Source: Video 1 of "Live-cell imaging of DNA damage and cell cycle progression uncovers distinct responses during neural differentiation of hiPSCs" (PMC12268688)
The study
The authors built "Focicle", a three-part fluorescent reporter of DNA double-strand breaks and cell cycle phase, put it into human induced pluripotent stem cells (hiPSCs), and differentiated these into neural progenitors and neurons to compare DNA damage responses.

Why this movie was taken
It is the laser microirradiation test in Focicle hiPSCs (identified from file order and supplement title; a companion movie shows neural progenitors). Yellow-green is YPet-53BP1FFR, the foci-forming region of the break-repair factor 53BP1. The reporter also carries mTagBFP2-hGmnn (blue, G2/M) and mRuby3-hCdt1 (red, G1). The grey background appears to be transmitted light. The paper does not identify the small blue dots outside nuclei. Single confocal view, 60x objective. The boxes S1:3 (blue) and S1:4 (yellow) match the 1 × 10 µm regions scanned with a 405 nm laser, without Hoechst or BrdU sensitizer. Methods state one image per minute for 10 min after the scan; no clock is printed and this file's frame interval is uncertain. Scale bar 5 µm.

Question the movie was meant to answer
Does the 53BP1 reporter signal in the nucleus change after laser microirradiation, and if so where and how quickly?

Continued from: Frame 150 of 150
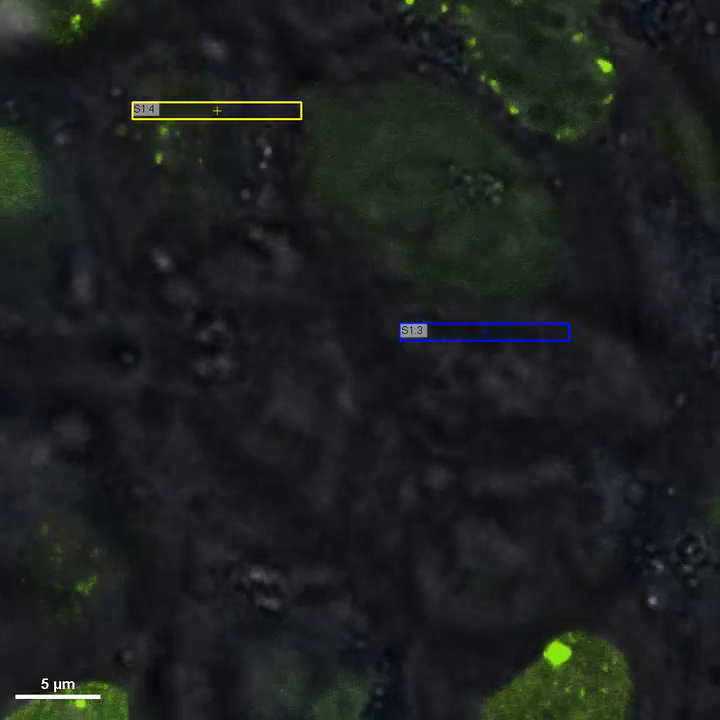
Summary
A double-strand break makes nearby chromatin a binding site for the 53BP1 fragment. In other work, ATM, MDC1, RNF8 and RNF168 build the H2A ubiquitin mark, which the fragment reads together with methylated H4K20. No clock is printed, so times are frame numbers; a new image appears every third frame, 51 in all. At frame 1 both target nuclei hold mostly diffuse reporter and a few foci, probably spontaneous damage. By frame 3 both have dimmed by about a quarter to two fifths, probably bleached by the scan, but no track exists. At frame 6 the first foci lie along the laser lines; by frame 15 they form a thick bar in S1:4 and a broken line in S1:3. Loading slows by frames 21–30, while the scanned nucleoplasms keep losing diffuse reporter. By frame 42 S1:4's bar has two lobes and S1:3's track is more continuous; both have moved with their nuclei, as expected for chromatin-bound reporter. The tracks then dim slowly, at first not much faster than unscanned nucleoplasm. S1:3's is gone by frame 120 and S1:4's by frame 150, while unscanned nuclei also leave the plane, so repair cannot be separated from movement and bleaching.

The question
The movie answers this partly. The 53BP1 reporter clearly changes where it sits: in both scanned nuclei it gathers along the laser track, while unscanned nuclei gain and lose foci but never form a straight line. Frames 1 and 3 show no track. Recruitment is first visible at frame 6, the second image after the presumed scan; S1:4's track is nearly at full strength by frame 9–12, whereas S1:3's needs until about frame 21–24. The delay in minutes cannot be read: the scan frame is inferred from dimming, and 51 images do not match the stated 10 min at one per minute. If images were nonetheless a minute apart, recruitment would begin within about 2 min, in line with the lag of about 1–2 min after ion irradiation (PMC3408406) and the 2–4 min inflection for a 53BP1 fragment after laser damage (PMC3509127) in other cells. Loss of the tracks does not show when repair ends, and two nuclei cannot establish a typical rate.

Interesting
1. The nucleoplasm of both scanned nuclei loses nearly half its remaining diffuse reporter between frames 3 and 30 as the tracks fill, against about a fifth in two well-followed unscanned nuclei and two fifths in a third. Laser damage may draw on a limited reporter pool. Confidence is low to moderate, because focal movement also dims nuclei and, in other work, unbound full-length 53BP1 is degraded after irradiation (PMC4206297). Z-stacks measuring total nuclear reporter, with varied laser dose and an equally bleached, undamaged control, would test this.

2. S1:4's separate foci merge into smooth lobes, whereas S1:3's track stays granular (frames 9–42). Reporter level, chromatin compaction or cell cycle phase might set how damage domains coalesce; fusion of 53BP1 foci is known from other cells (PMC10620078). Confidence is low, since about half of S1:4's bar lies near the display ceiling, which hides grain, and depth matters too. Unsaturated 3D imaging at matched doses, with bleach recovery and sorting by reporter level and phase, would help.

3. An unscanned cell between the targets holds diffuse, focus-free reporter that fills transient blebs, then rounds into an oval (frames 114–150). It may have entered mitosis, when 53BP1 is kept off damaged chromatin in other cells (PMC6751209); a slight geminin-channel tint would fit. Confidence is moderate to high for blebbing and low for mitosis, because stem cells also bleb without dividing and apoptotic blebs can retract (PMC6414319). A DNA or histone label, an envelope marker, and faster and longer imaging would separate these.

